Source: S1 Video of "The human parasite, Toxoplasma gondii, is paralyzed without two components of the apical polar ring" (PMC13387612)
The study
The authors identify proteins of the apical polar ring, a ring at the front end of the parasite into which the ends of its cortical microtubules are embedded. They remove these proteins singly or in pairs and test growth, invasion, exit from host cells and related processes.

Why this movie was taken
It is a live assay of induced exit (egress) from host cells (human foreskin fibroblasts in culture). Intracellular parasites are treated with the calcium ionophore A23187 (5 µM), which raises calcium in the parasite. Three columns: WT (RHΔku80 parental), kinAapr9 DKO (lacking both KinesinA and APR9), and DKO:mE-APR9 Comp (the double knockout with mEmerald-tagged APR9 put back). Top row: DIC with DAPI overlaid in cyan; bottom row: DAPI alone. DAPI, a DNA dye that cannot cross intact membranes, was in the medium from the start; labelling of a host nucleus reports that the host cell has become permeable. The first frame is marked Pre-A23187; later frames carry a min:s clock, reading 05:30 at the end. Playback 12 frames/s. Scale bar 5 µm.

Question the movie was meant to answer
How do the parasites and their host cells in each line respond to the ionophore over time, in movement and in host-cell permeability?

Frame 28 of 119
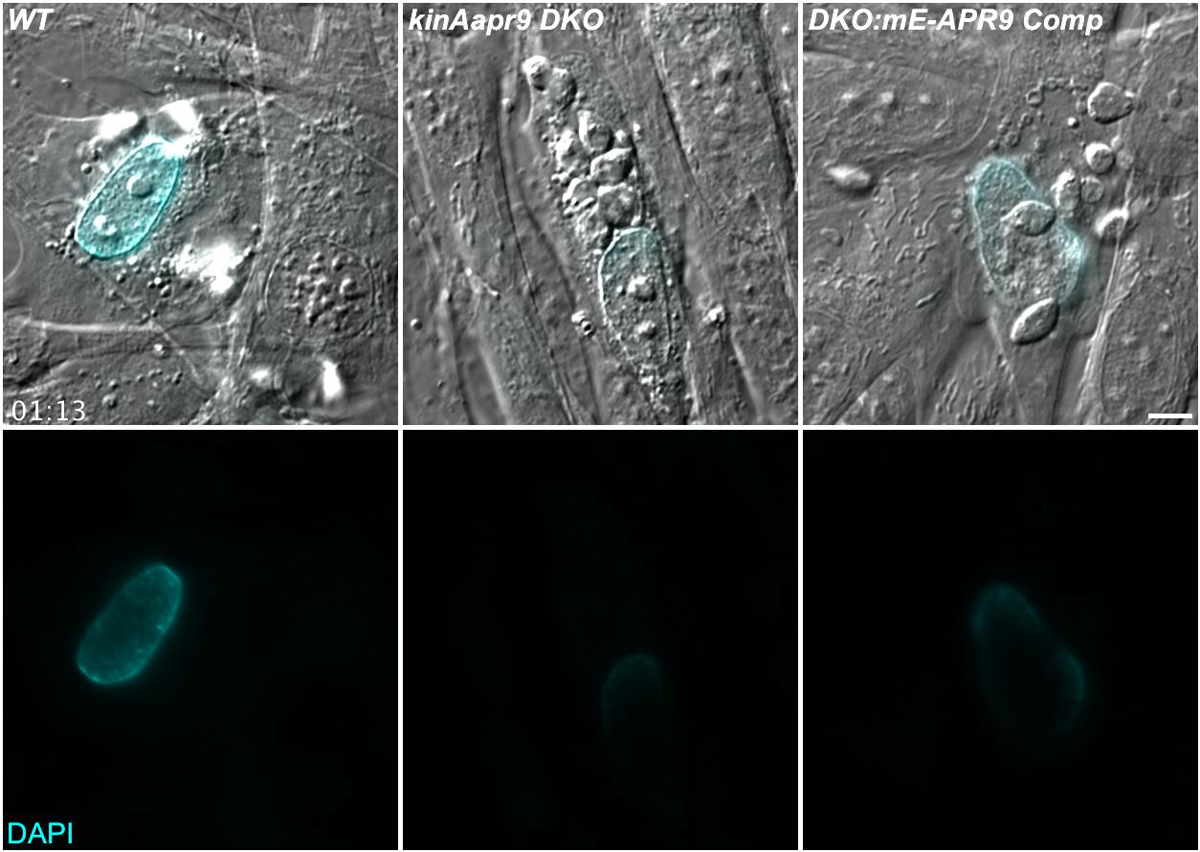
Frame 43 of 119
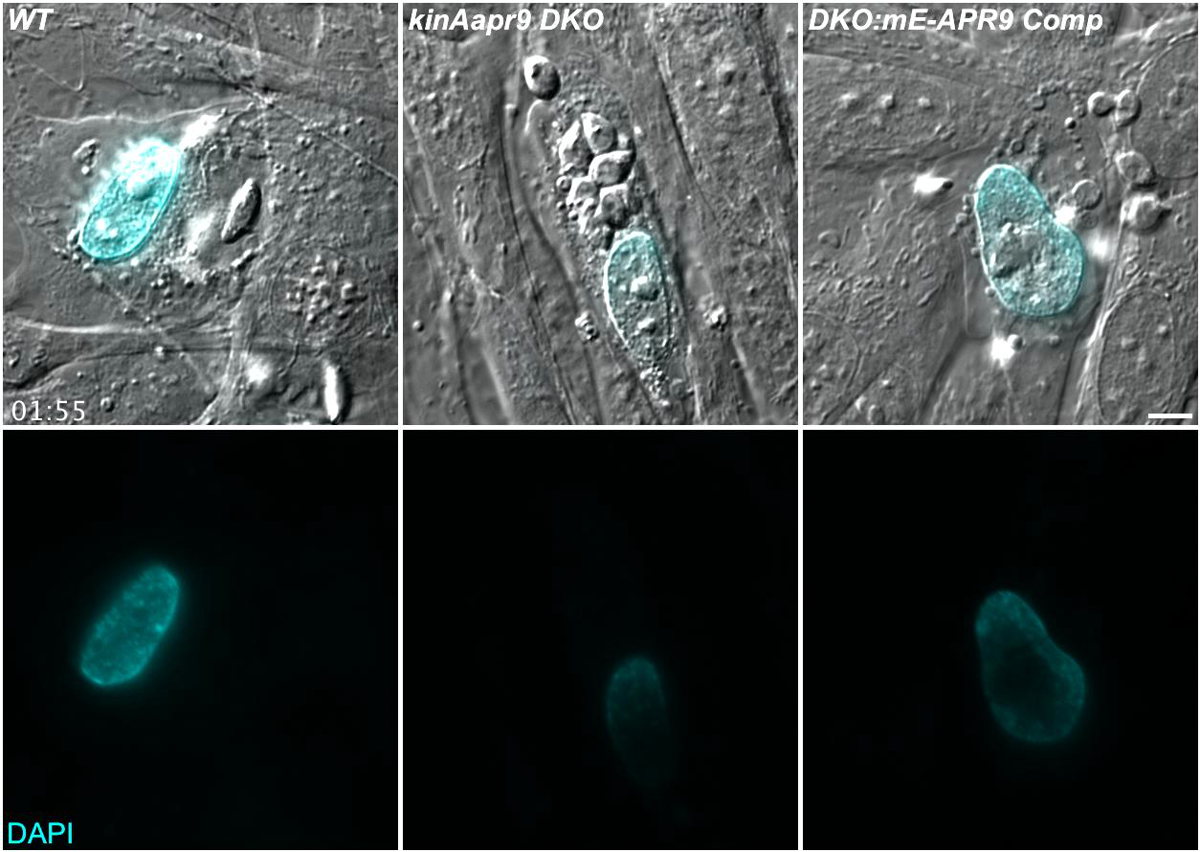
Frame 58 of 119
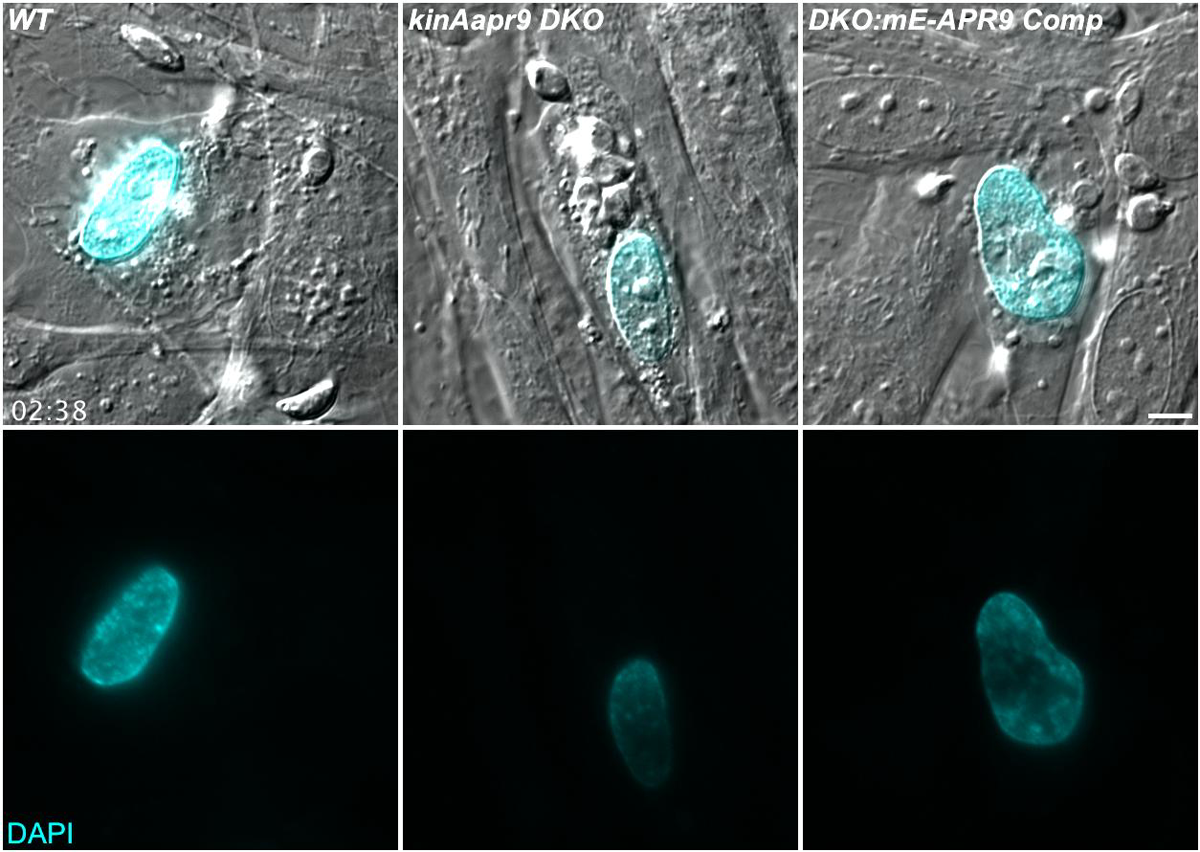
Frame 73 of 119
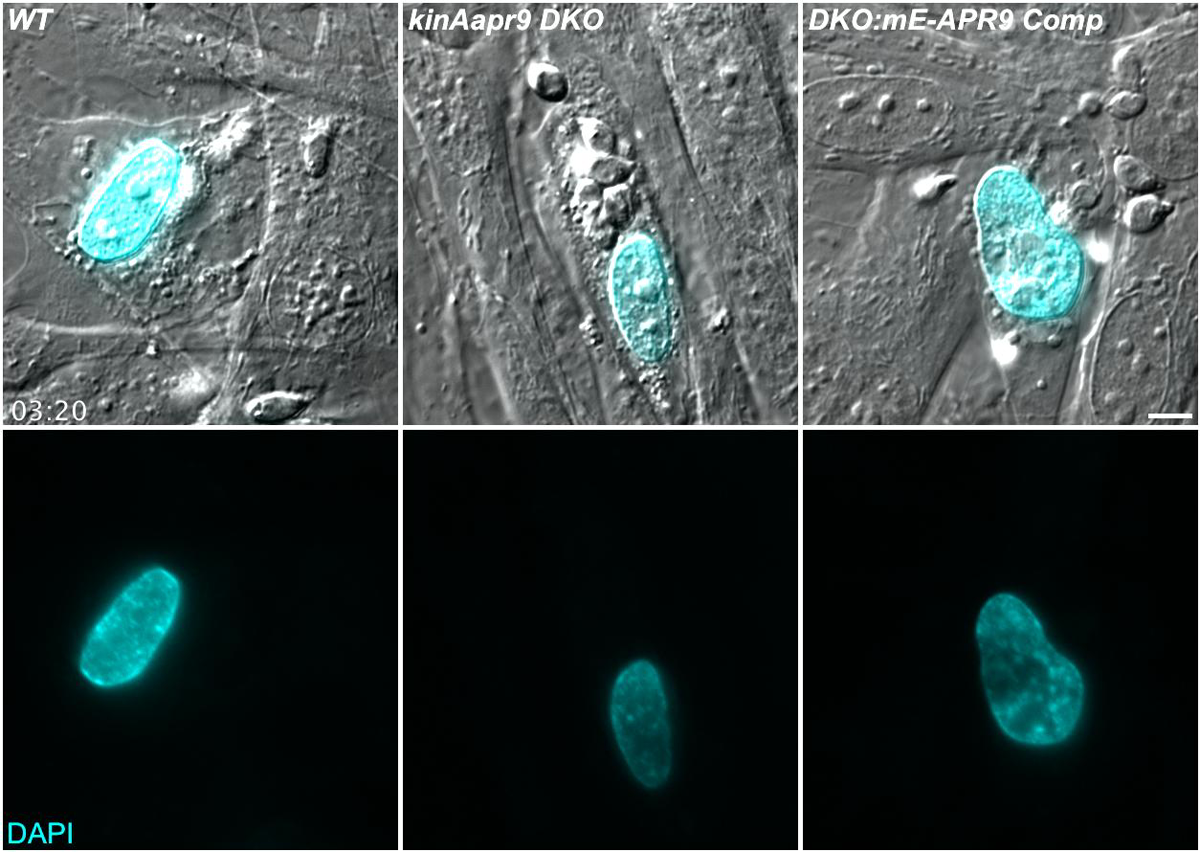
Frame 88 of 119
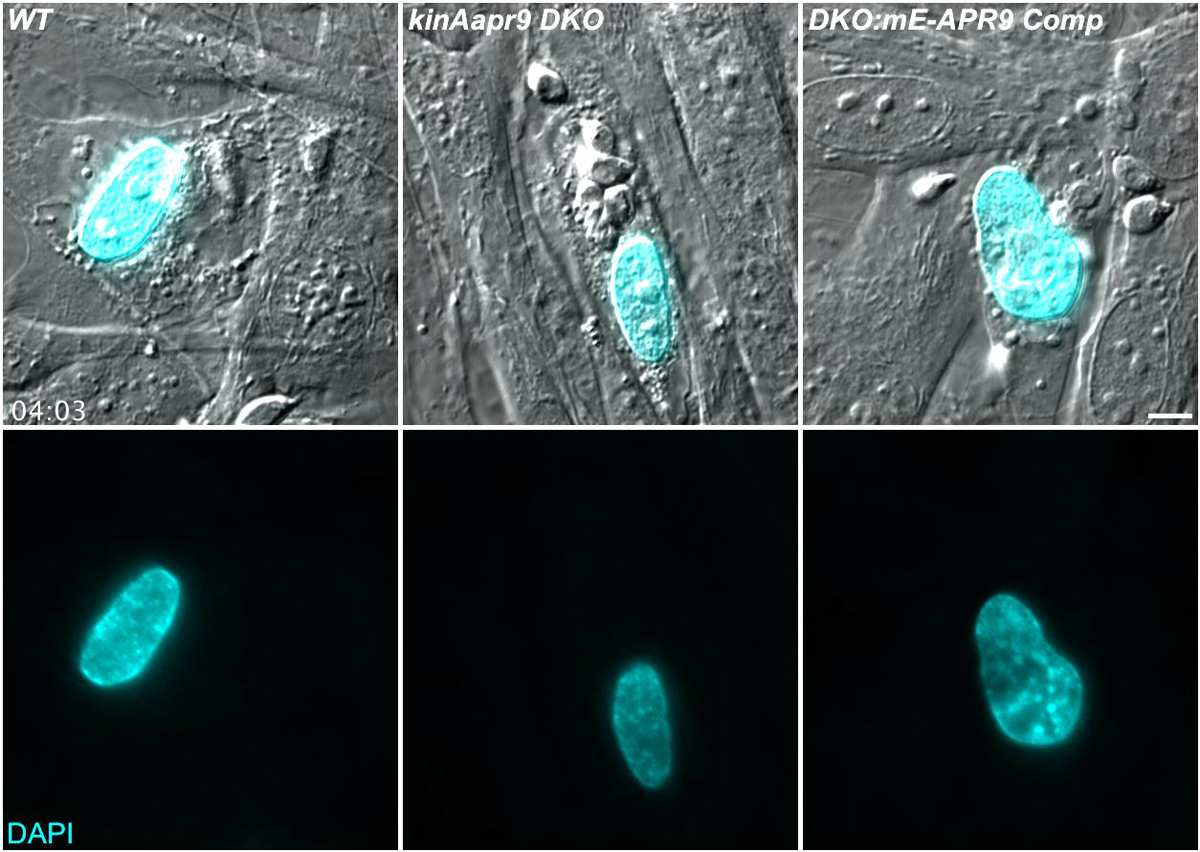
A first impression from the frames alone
Host membrane breach is uncoupled from parasite dispersal in the double knockout. Frames: the host turns granular and its nucleus takes up DAPI from about 00:50-00:53, yet nearly all parasites stay in a column until 05:30. Wild-type and complemented parasites scatter within seconds of breach. The knockout's nucleus ends about as bright as the wild-type one, so a resealed host does not explain the arrest. Established: ionophore-induced secretion, including PLP1, can permeabilise hosts without parasite motility. Inference: losing KinesinA and APR9 leaves enough secretion for breach but impairs motility or its conversion into travel. One vacuole is shown per line.

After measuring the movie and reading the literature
Paralysed parasites still open their host cell
In the one double-knockout vacuole filmed with dye, Toxoplasma lacking KinesinA and APR9 made their host cell leaky after a calcium signal yet all but one stayed put; the source paper already reports this from the same cell.

What is missing comes first. Nothing in these movies tests which factor opens the host in the double knockout, and only one knockout vacuole was filmed with dye. What is seen is that this host became leaky while nearly all its parasites stayed.

When calcium rises, Toxoplasma normally secretes proteins that open the host and starts gliding out at about the same time. In the knockout panel the host turns granular at frames 19-20 and its nucleus takes up DAPI from frames 20-21, about 0:50-0:53, after a flat baseline. One parasite reaches the upper tip by frames 22-26 and stops; about 6-8 others stay in a column to 5:30. Wild-type and complemented parasites, one vacuole each, leave within tens of seconds. In wild type, movement appears a frame before the dye, so breach does not strictly lead.

No neighbour of the knockout host labels. One neighbour in the complemented field does, faintly and more than three minutes after the main host. A general ionophore effect is therefore unlikely. The matching final brightness is weak evidence because pixels clip and scaling is unknown. Dye fills the vacuole-facing side first in the knockout, but also in the complemented cell, so this locates nothing special.

The actin-reporter movie of the knockout shows a granular host with a stationary cluster until 6:29 and no clear exit; the two comparison lines disperse. It carries no DAPI, so leakage there is inferred.

The paper says all this. It reports near paralysis, 0 of 19 knockout vacuoles dispersing in 300 s, and hosts still permeabilised by secreted factors, citing this video and these cells. Its plot also holds the evidence against a motility-free breach: in about 13-14 of 19 vacuoles at least one parasite began to leave, as here. A single moving parasite may thus have helped open this host, though residual secretion and the known ability of immobilised wild-type parasites to open hosts through PLP1 make secretion likelier. Why the parasites are paralysed is left open by the authors among actin, conoid, secretion or an unknown control.

The pattern is older: akmt knockout parasites permeabilised about 90% of vacuoles with under 1% dispersing. The only leftover is slower initial dye uptake in the knockout host, from one cell per line and with the complemented cell also slow. The observation is real and the explanation is the paper's own; its secretion step remains an inference.

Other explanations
(1) The moving parasite tore the host, about 0.15 as sole cause. For: coincidence in time in 1 of 1 dye vacuoles; first-parasite egress in about 13-14 of 19. Against: S4 host changes without clear exit (a bright non-fluorescent spot near that nucleus is unidentified); PLP1 precedent. The vacuole-facing dye gradient does not decide it, as Comp shows one too.
(2) Direct ionophore damage to hosts, under 0.05. No neighbour labels simultaneously in any of 3 columns. The single late Comp neighbour lies beside escaped parasites; wounding, unseen infection and slow ionophore effect cannot be told apart.
(3) Display or focus artefact, under 0.02: sustained nucleus-shaped rise plus DIC change.
(4) Failure of calcium sensing: not supported; hosts leak and apical actin responds.

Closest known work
PMC13387612 (opened): same result, same cells. Nearest earlier paper, PMC3164638 (opened, passages): akmt knockout in HFF with 5 µM A23187; about 90% of vacuoles permeabilised while under 1% disperse at 10 min, and live video shows motility and permeabilisation nearly simultaneous in controls but separated in the knockout. Differs by gene and by antibody access instead of DAPI. PMC4223073 (opened, passages): cytochalasin-D-immobilised WT permeabilise hosts, PLP1-dependent; drug rather than mutant. PMC5473411: search abstract only, not opened. Left as new here: nothing beyond an unreplicated uptake-rate difference.

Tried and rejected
Equal final brightness as equal permeability: rejected, clipping and unknown scaling. Dye gradient as evidence that breach began at the vacuole or as a DKO feature: rejected, Comp has it and WT has a weak one. Neighbour labelling as refutation: not met in DKO; late Comp neighbour is not simultaneous. DIC texture maps for dispersal: not discriminating, focus and host granulation dominate. Scale-bar detection caught the panel border, so no distances are given.

